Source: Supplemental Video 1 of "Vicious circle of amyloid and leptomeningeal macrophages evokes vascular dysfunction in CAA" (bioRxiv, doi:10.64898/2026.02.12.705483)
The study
The authors use repeated two-photon imaging through a cranial window over the somatosensory cortex of living Alzheimer's model mice (App NL-G-F/NL-G-F crossed with Cx3cr1 GFP/+) to follow Aβ, brain-surface vessels and nearby immune cells.

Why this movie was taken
It is part of the basic long-term description of Aβ at leptomeningeal (subarachnoid) arteries in untreated mice. One region is shown in a single panel. Cyan is most likely methoxy-X04, an Aβ dye injected intraperitoneally one day before each session; red is most likely 70 kDa Texas Red dextran, injected intravenously just before imaging to fill the vessel lumen. The colours are inferred from the methods and other legends; no GFP (microglia/macrophage) channel is described for this movie. The label at top right is in weeks and matches mouse age, 24 to 36 weeks; imaging was weekly, giving 13 frames. Dyes were given anew for each session. Scale bar 25 µm.

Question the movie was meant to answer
Does the Aβ signal at a leptomeningeal artery change in amount, shape or position over these weeks, and if so, how?

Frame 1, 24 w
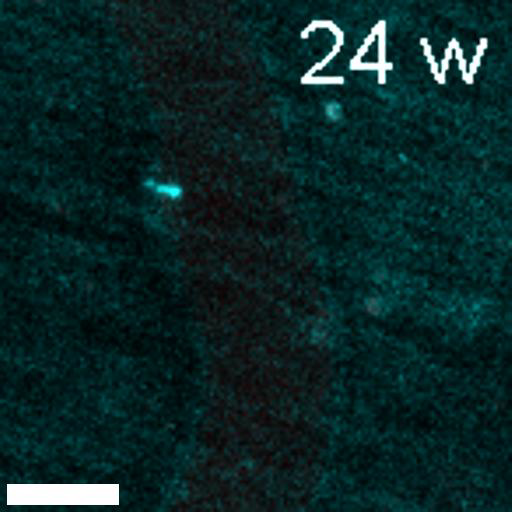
A leptomeningeal artery runs through the subarachnoid space on the cortical surface, its lumen faintly filled by what is probably Texas Red dextran and about 25–30 µm wide. Around such a lumen lie endothelium, circumferential smooth muscle cells with basement membrane between them, then a thin adventitia and leptomeningeal cells bathed in cerebrospinal fluid, where macrophages reside. Neurons in App NL-G-F mice release Aβ that aggregates readily because of the Arctic mutation. From other work, soluble Aβ is thought to drain along vessel walls and CSF routes, and what is not cleared can form fibrils in the arterial wall, as cerebral amyloid angiopathy. Methoxy-X04 binds the β-sheet fibrils, so it reports aggregated rather than soluble Aβ.

At 24 weeks the wall is only sparsely affected: one compact deposit, about 9 µm long, sits at one edge of the lumen, lying across the vessel axis with a dimmer outer end. That orientation would suit fibrils lodged between smooth muscle cells, though neither muscle nor macrophages are labelled here. A weaker, round, roughly 4 µm body beyond the opposite wall could be amyloid or an autofluorescent cell. Weekly imaging will test whether deposition outpaces removal, or whether amyloid here is reshaped, relocated or cleared.

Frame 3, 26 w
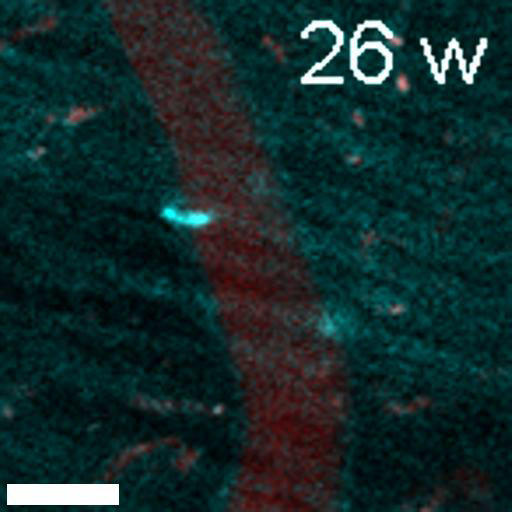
The arterial amyloid is growing where it already sits rather than seeding across the wall. The single deposit lengthens from about 9 µm to 11 µm at 25 weeks and 12 µm at 26 weeks, most of the gain coming in the first week. Its dim outer end has become a bright, continuous part of a slightly curved rod. Probably Aβ arriving along the wall adds to existing fibrils, which is easier than nucleating new ones; fresh methoxy-X04 and a different focal plane could account for part of the gain.

The rod's inner end now overlaps the lumen edge, as expected if it follows the circumferential wall over the vessel. The lumen looks wider at 25 weeks and narrower, about 20 µm, at 26, which could reflect arterial tone or imaging depth.

The round body beyond the opposite wall is not recognizable now, so stable amyloid is less likely there. A faint haze at that wall could be early deposition, but remains uncertain.

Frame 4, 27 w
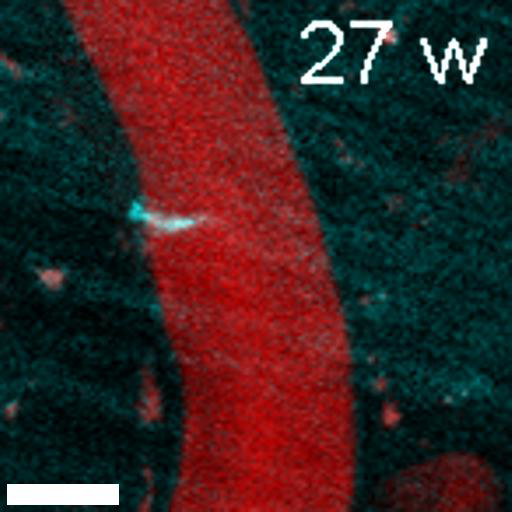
The arterial amyloid stays attached to the wall and reaches further around it. The rod's bright part now spans about 15 µm, up from 12, and its inner end tapers to a faint tip a few micrometres further on. Its outer end still sits just outside the lumen edge, even though that edge now lies further out, as expected of fibrils anchored in the wall. Most of the rod overlaps the lumen, probably because it curves over the vessel within the circumferential wall; amyloid inside flowing blood is unlikely.

Growth at the inner tip is plausible, but the rod is not clearly brighter, so added fibril mass is unproven. The dextran-filled lumen now measures about 37 µm across, against 20–23 µm at 26 weeks. Its edges were about equally sharp in both weeks, which fits a real change in arterial tone at least as well as an off-centre plane; in other work isoflurane widens pial arterioles of adult mice by about 64% (PMC11568297). A wider artery would stretch the wall and a different plane would expose more of it, so either could lengthen the rod without new fibrils.

The haze at the opposite wall is gone, which weakens the case for early deposition there.

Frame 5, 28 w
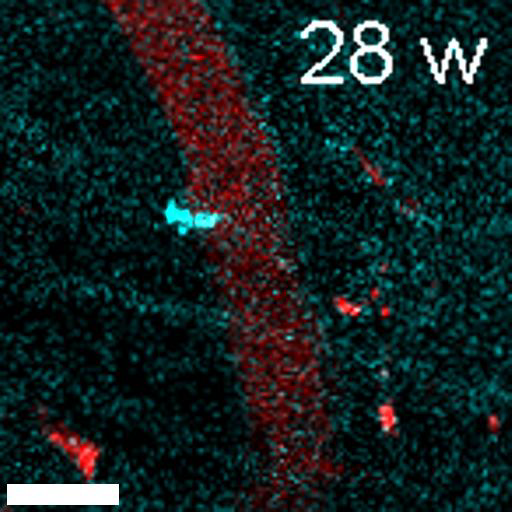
The arterial amyloid persists at the same wall site, but its apparent lengthening does not continue. The bright part is back to about 12 µm, and last week's tapered inner tip is mostly gone. The dextran-filled lumen has also narrowed, to about 21 µm beside the deposit and 17 µm further along, so the rod has lengthened and shortened together with the artery's apparent width over these two weeks. A constricted wall would shorten the rod, and an off-centre optical section would miss part of it; trimming of fibrils is possible but not needed. In this noisy image a faint tip could also be lost, so neither growth nor loss around the wall is established.

The deposit now looks thicker and lobed, with a shallow notch between two segments and roughly half its length outside the lumen edge. That could reflect fibrils added on the outer side of the wall, but the noisier image and saturated methoxy-X04 signal can also broaden it.

Small bodies nearby outshine the lumen in the dextran channel; they may be macrophages holding dextran or autofluorescent pigment, but none contacts the amyloid.

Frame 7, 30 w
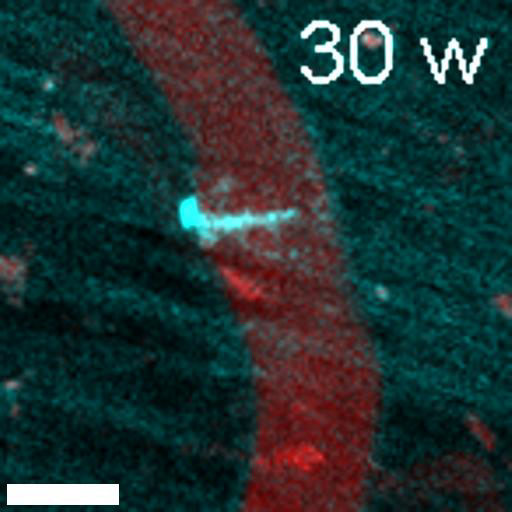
The arterial amyloid now extends circumferentially, crossing most of the vessel's visible width while staying anchored at its original edge. The deposit spans about 24 µm at 29 weeks and 26 µm at 30, against 12 µm at 28. The imaging is much clearer, so part of that jump is recovered signal. Still, the rod is about 10 µm longer than at 27 weeks although the lumen is narrower, about 25–30 µm instead of 37, so a stretched wall cannot explain it and real lengthening is likely.

A bright knob, about 7 µm along the vessel, marks the older outer end, and a thin tapering arm runs inward. This shape fits fibrils extending through the basement membrane between neighbouring smooth muscle cells, with the knob seen where the wall turns edge-on. In human leptomeningeal arteries, Aβ first deposits in the basement membranes of the muscle layer (PMC4827375).

Faint patches flanking the arm in both weeks could be early amyloid, but similar fibrous signal outside the artery suggests collagen. A dextran-bright body a few micrometres away may be a macrophage; it does not touch the deposit.

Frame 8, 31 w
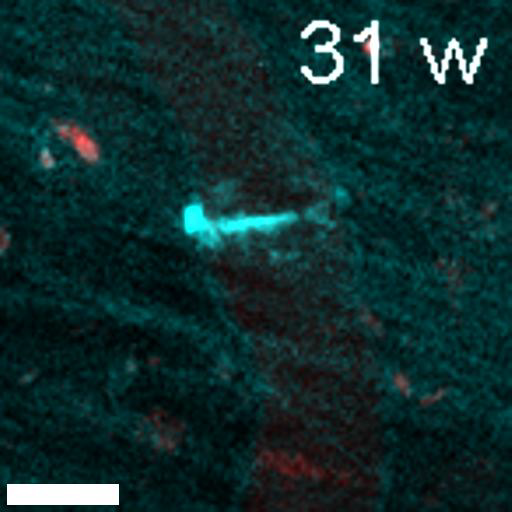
The arterial amyloid is filling in around the circumference rather than lengthening as one rod. The bright deposit still spans about 25 µm and its inner arm keeps its width of roughly 3–3.5 µm, but the arm's outer half is now brighter and more even. Beyond the tip, faint methoxy-X04 patches and a small spot at the opposite wall now lie roughly in line with it, bringing the discontinuous track to about 37 µm. The spot stands clearly above the surrounding tissue signal. Probably Aβ is aggregating at separate points in the same band of wall, which may later join the arm.

The patches flanking the arm recur in the same places, about as prominent as before, which makes early amyloid likelier, although collagen is not excluded. The lumen is much dimmer but keeps a similar outline, suggesting less dextran signal or a plane nearer the upper wall rather than narrowing; such a plane could also reveal more wall amyloid.

The dextran-bright body near the deposit is no longer visible. If it was a macrophage, it may have moved, lost label or left the plane; the amyloid beside it shows no clear loss.

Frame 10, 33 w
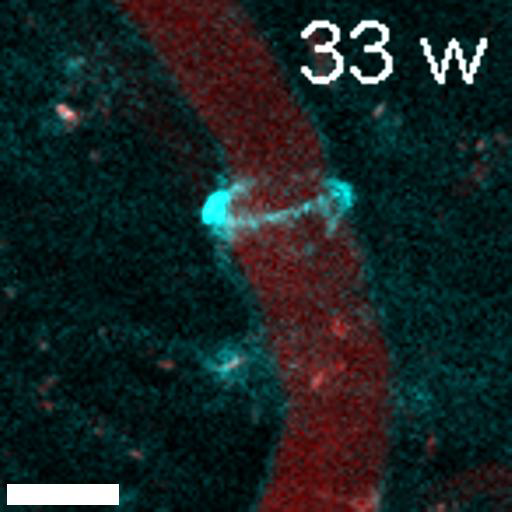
The arterial amyloid now bridges the visible wall from edge to edge, and the opposite side has become a second major site. The small spot there brightens into a compact deposit at 32 weeks and by 33 is a hooked mass about 7 µm long, with a thin branch along the wall. A continuous though beaded strand now joins it to the original knob. This supports separate aggregates linking within one circumferential band, probably between smooth muscle cells; a complete ring remains unproven because the far wall is not resolved.

The strand is thinner and dimmer than the thick arm at 31 weeks. Some fibrils could have been removed, but a deeper plane would also weaken amyloid on the upper wall and favour both edge-on sides.

The track spans about 42 µm at 32 weeks and 34 µm at 33 as the lumen shrinks from roughly 35 to 24 µm. Both deposits follow the wall inward, so altered arterial tone is plausible, though an off-centre plane could contribute; the shorter span is not evidence of clearance.

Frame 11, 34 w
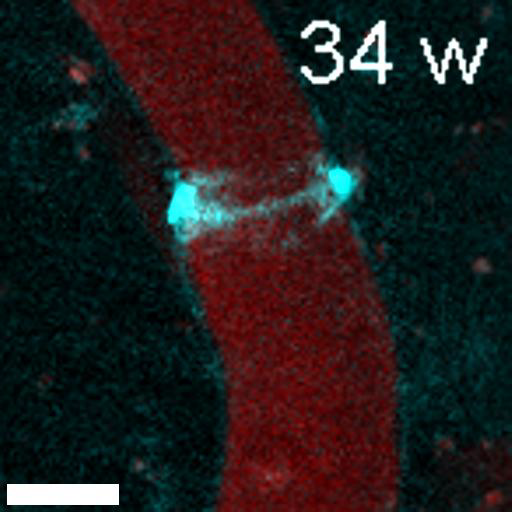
The arterial amyloid stays in place and continues to consolidate at the newer site. There the hooked mass has become a compact, saturated methoxy-X04 knob about 6 µm across, and its thin branch is now a sharper, straight spike running obliquely over the wall. Fibrils are probably packing onto that site, although a better-centred plane would also brighten it.

The dextran-filled lumen widens again, from about 24 to 37 µm below the deposit, and both knobs move outward with their walls, returning the span to about 42 µm. That supports reading the shorter 33-week span as altered geometry, from arterial tone or imaging plane, rather than clearance.

The linking strand persists, broader and grainier near the original knob. A fainter second arm leaves the same knob roughly 7 µm away and parallel to it, as at 33 weeks. That spacing is near the width of one smooth muscle cell, so amyloid may be outlining both its sides; the muscle is unlabelled, so this is a guess.

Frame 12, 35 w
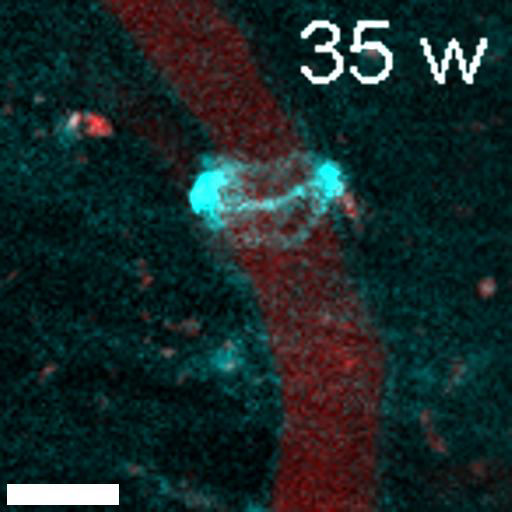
The arterial amyloid is spreading along the vessel as well as around it, turning a single band into a meshwork. The linking strand is now a thinner, sharper, continuous line and brighter along its middle, and fainter methoxy-X04 arcs flank it on both sides. One extends last week's second arm most of the way across, and the other curves from the newer knob where the straight spike had been. The arcs lie roughly 7–9 µm from the strand, which strengthens, without proving, the idea that fibrils outline neighbouring smooth muscle cells.

Both knobs look broader, the original about 8 µm across instead of 6. Added fibrils are likely, though saturation and wall bunching could contribute. The lumen narrows from about 37 to 21 µm and the span falls to about 34 µm, again without evident clearance. Because the lumen edges stay fairly sharp and both knobs move inward, constriction is a good explanation, and it would crowd wall amyloid into brighter lines; a shallower plane remains possible.

A dextran-bright body now abuts the newer knob, where only a faint signal lay last week. It may be a macrophage, but the amyloid there shows no clear loss.

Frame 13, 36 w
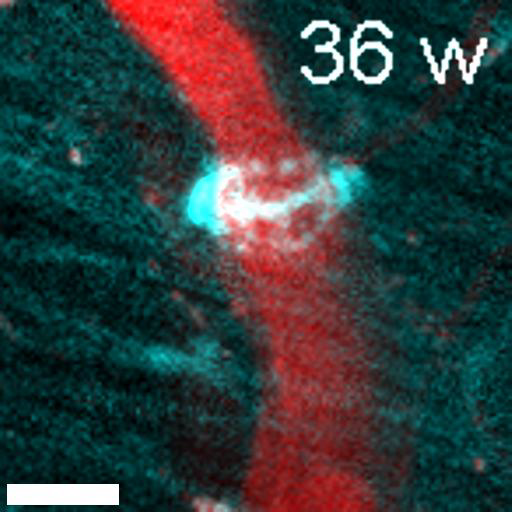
The arterial amyloid ends the series as a heavier, edge-to-edge circumferential band. The linking strand, a thin line at 35 weeks, is now roughly 4–6 µm thick and merges with the original knob. The thickening is present in the methoxy-X04 signal itself, so the strong dextran behind it does not create it, and fibrils are probably still packing along the established track. The whole methoxy-X04 image is brighter and more saturated this week, however, which exaggerates the gain.

The flanking arcs persist about 7–9 µm from the strand, partly as separate spots, so the meshwork remains patchy. The newer knob is dimmer and less compact despite the brighter image, which weakens the case for growth there at 35 weeks. The dextran-bright body is gone from its place; local macrophage removal is possible, but the lumen edges are blurred and fibrous tissue is more visible, suggesting a different plane. The outer edges lie about 40 µm apart, again without a clear overall loss.

Across 12 weeks, one 9 µm deposit became an anchored band with a second site across the vessel. Weekly shape fluctuates, but net accumulation and circumferential spread outpace any visible clearance in this untreated artery.

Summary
Neurons in App NL-G-F mice release aggregation-prone Aβ. In other work, Aβ that is not cleared along vessel walls and CSF routes can form fibrils in arterial walls, first in the basement membranes of the muscle layer (human arteries, PMC4827375). Methoxy-X04 here reports those fibrils at one leptomeningeal artery. At 24 weeks the wall carries one compact deposit about 9 µm long. It grows modestly to 12 µm by 26 weeks; at 27–28 weeks its length rises and falls with the lumen's apparent width, so arterial tone or imaging plane confounds it. By 29–30 weeks it reaches about 24–26 µm across the vessel, with a bright knob at its original edge. At 31 weeks faint patches and an opposite-wall spot lie in line with it. By 33 weeks that spot is a second major deposit, joined to the first by a beaded strand. The strand persists through 36 weeks, with patchy flanking arcs and a broad original knob. Probably Aβ adds to existing fibrils and aggregates at nearby wall sites, so local accumulation exceeds removal. From 32 to 35 weeks the lumen alternates between about 38 and 22 µm and the two knobs move apart and together with it, as expected of amyloid held in the wall.

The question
Yes: the amyloid increases and changes shape, while staying at the same arterial segment. A short rod (24 w) lengthens across the vessel (29–31 w), gains an opposite-wall deposit (32–33 w) and becomes an edge-to-edge band spanning about 42 µm at 34 weeks and 40 µm at 36. The area above one fixed methoxy-X04 level rises from about 20 µm² at 24 weeks to 165 at 30–31 and 310 at 35; the larger value at 36 is inflated by a brighter image. Its position changes by spreading around the wall, not by migrating. The movie answers clearly for net growth and circumferential spread, best seen by comparing 24, 31, 34 and 36 weeks. It answers only partly for rate and removal: plane, arterial tone, dye signal and saturation vary weekly, so transient thinning or local loss cannot be separated from them. A closed ring is not shown, because the far wall is unresolved. One artery cannot show how typical this is.

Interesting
1. Amyloid stays confined to a short segment while most of the visible wall remains free of bright deposits. Existing fibrils or a local weakness in clearance may favour this site. The confinement is fairly certain, the cause is not. Tracer drainage and wall motion could be compared between this segment and its neighbours before deposits appear.

2. The strand and its flanking arcs run roughly parallel, 7–9 µm apart (clearest at 35–36 w). Fibrils may outline individual smooth muscle cells, which are ring-like on pial arterioles (PMC11568297). Moderately likely; a smooth muscle reporter, or later α-smooth muscle actin and laminin staining with three-dimensional imaging, would test it.

3. The opposite-wall deposit appears as a separate spot at 31 weeks, before a continuous link is visible. It may have nucleated independently or been seeded through the same band, but a dim or out-of-plane link could have been missed. Low to moderate confidence. Full-depth stacks every few days, with two amyloid dyes given sequentially to mark older and newer fibrils, could separate these.

